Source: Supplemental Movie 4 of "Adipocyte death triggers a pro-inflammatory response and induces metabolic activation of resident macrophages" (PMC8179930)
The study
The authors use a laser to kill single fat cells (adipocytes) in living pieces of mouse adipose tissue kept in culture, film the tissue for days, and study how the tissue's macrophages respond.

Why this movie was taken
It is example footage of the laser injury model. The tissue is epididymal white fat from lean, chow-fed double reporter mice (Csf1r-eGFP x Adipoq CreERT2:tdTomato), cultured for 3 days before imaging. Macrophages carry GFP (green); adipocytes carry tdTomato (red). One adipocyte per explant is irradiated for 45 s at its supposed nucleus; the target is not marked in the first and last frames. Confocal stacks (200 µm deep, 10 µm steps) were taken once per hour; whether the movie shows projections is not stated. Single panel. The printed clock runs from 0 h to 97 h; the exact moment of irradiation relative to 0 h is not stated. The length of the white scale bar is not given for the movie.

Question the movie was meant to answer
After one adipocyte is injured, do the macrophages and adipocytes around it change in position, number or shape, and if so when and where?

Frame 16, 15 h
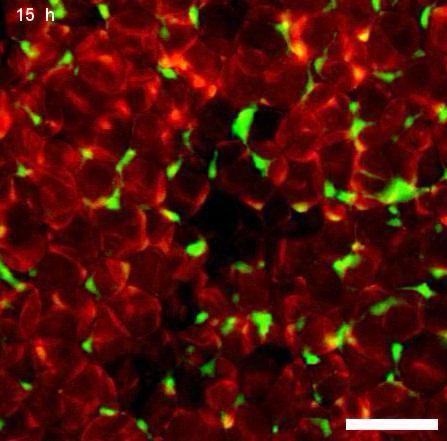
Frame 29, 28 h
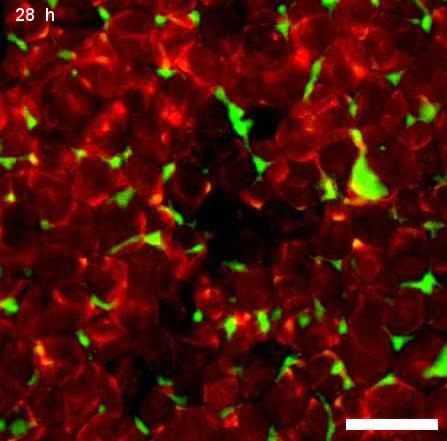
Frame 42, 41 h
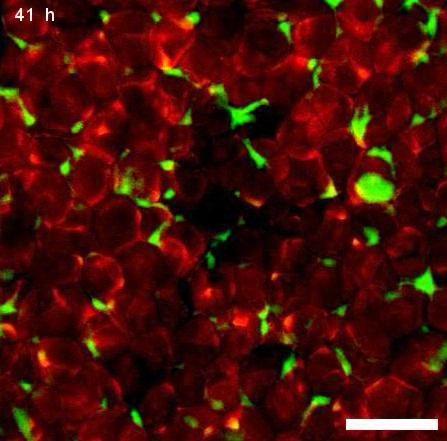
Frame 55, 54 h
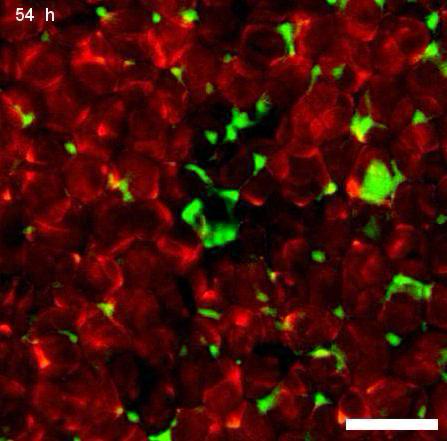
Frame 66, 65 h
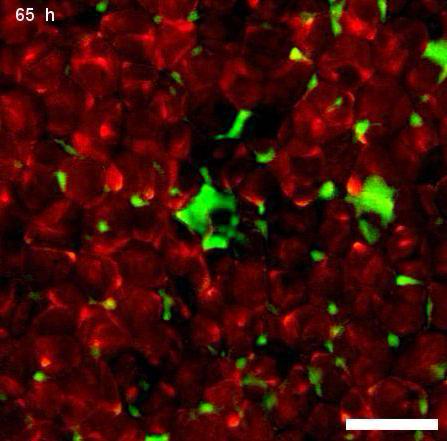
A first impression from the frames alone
Macrophages assemble a crown abruptly, from several points at once, after about two days of only passing contact. Frames: the target loses tdTomato between 0 and 1 h. Only small GFP pieces come and go at its edges until about 45 h. Three separate bodies stand on different sides at 46-47 h, and a nearly complete ring exists by 49-50 h. Knowledge: macrophages can react to lysed cells within minutes to hours, and dead adipocytes are known to acquire crowns. Inference: such a switch-like, multi-point start suggests a threshold or late cue, such as exposed lipid or a relay signal from the first contacts, rather than simple diffusion of early damage signals. One explant and an unknown irradiation time limit this.

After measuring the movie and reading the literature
Macrophages ring one killed fat cell late
In the one laser-killed fat cell filmed here, macrophages showed no net build-up for about 46 hours, then closed a ring within roughly 10 hours and kept thickening it for another day; the paper already shows this same cell, and its average over 35 cells starts rising much earlier, at 10 hours.

This is one irradiated adipocyte, and the tests that would decide the mechanism (single-target onset times, membrane and lipid dyes, sham explants) cannot be run from these files.

A cell near the centre loses its red reporter between the first two frames and stays dark for days. Fig 2B is the same explant with an asterisk on this cell.

For about 46 h macrophages do not accumulate there: cover is 3.2 +/- 1.0 % without upward trend. A ramp starting at 46 h (bootstrap 44-48) describes the record far better than onset at 10 h, any onset by 30 h, or a single step, whatever the disk size or centre. Field-wide green area, drift and repeated frames do not explain it. Three bodies do stand on three sides in frame 47.

'Abruptly' needs splitting. Occupied sectors go from 4 to 12 between frames 50 and 58. The mass does not switch: half of plateau at frame 65, 90 % at frame 83, with the largest jumps long after onset. 'Only passing contact' is too strong, as bodies recur at the lower edge from frame 19 and at the right-hand site from frame 37; whether they are the same cells cannot be told. Steep steps alone are not special, since 2 of 208 distant disks exceed the target's, but none of the 208 holds 30 % cover for 10 h.

The proposed threshold or relay is untested. The two-day silence is also not general: the mean over 35 crown-forming targets rises from 10 h, and about 70 % of targets had crowns at 24 h in another experiment. A smooth mean could hide scattered sharp starts. Mixtures of 10-h ramps fit my eye reading with 31 % starting after 44 h; 36-h ramps, like the one measured here, fit somewhat worse with none that late. The mean does not decide. The other three movies lack laser injury; in one, a crown builds over days beside an existing crown. Neighbours on the right also dimmed at once, so injury may have been wider than one cell.

I commit to a variable, here late, start of ordinary crown formation (about 0.6), with a true late cue or threshold at about 0.2. The observation is in print: Fig 2B, C show little signal at 24 h, a thin ring at 48 h and a crown at 72 h in this explant. After the whole text and every laser figure, only the hourly single-target trace is left as new.

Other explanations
(a) Threshold, late cue or relay (first reader); about 0.2, cause untested. For: sharp onset with no prior upward trend; three sides occupied in one frame; the paper found DAPI-excluding membranes at 24 h, leaving room for later leakage. Against: no membrane, lipid or signal readout; bodies recurred at the later sites for hours before; area then rises as a ramp; mean onset is 10 h. A chance first stable attachment would look the same.
(b) Relay by pioneer cells, a form of (a); about 0.1 within it. For: repeated bodies at the lower and right edge from frames 34-44. Against: identities cannot be followed at 1-h steps.
(c) Out-of-plane accumulation before 46 h; about 0.1. The movie's projection is unstated. The paper quantified maximum projections, and Fig 2C, printed for this explant, shows little GFP in the circle at 24 h and a thin ring at 48 h, though that panel may be one plane.
(d) Display, drift, focus or field-wide GFP change; under 0.03.
(e) Wider injury altering the timing; about 0.07. Right-hand neighbours also lost red at once (95 to 36 and 63 to 30) and dimmed further to 10-20: bleaching or collateral damage, unresolved.

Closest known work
Nearest: PMC8179930 (source, opened): same explant at four times and the mean time course; it gives no single-target kinetics. Left as new: only the hourly trace of one target (onset 46 h, ring closure about 10 h, area growth about 36 h). PMC12848297 (opened, passages): explants over days 3-7, loss of tdTomato then crowns, and a citation that crowns develop within 24-48 h of induced adipocyte death; no single-cell onset analysis in the passages seen. PMC4878183 (opened, passages): macrophages digest dead adipocytes in extracellular compartments; contact-level digestion, not recruitment timing. PMC11640804 (opened, passages): same reporter explants, dedifferentiation; no laser timing in passages seen. PMC4388837 (search abstract only): adipocyte microparticles as caspase-3-dependent find-me signals; a candidate cue. Searches found no single-target test of abrupt against gradual crown onset.

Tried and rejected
Onset at 10 h, any onset by 30 h and a single step were fitted and rejected against a ramp from 46 h. A logistic (midpoint 64 h) was also fitted. Field-wide GFP change, drift and repeated frames rejected; threshold and ROI dependence rejected. Progressive approach not seen: cover in the 40-60 px shell falls from about 5 % at 6-18 h to 0.3 % at 48-54 h, and the 60-90 px shell stays at 3-6 %; local cells moving onto the target would fit but are not proved. Uniqueness of the step or of full sectors was rejected: 2 of 208 and 1 of 141 distant sites match or exceed the criterion; only lasting cover is unique to the target region. Mean-curve mixtures could not separate abrupt from gradual starts. A check failed and was rerun as a check.

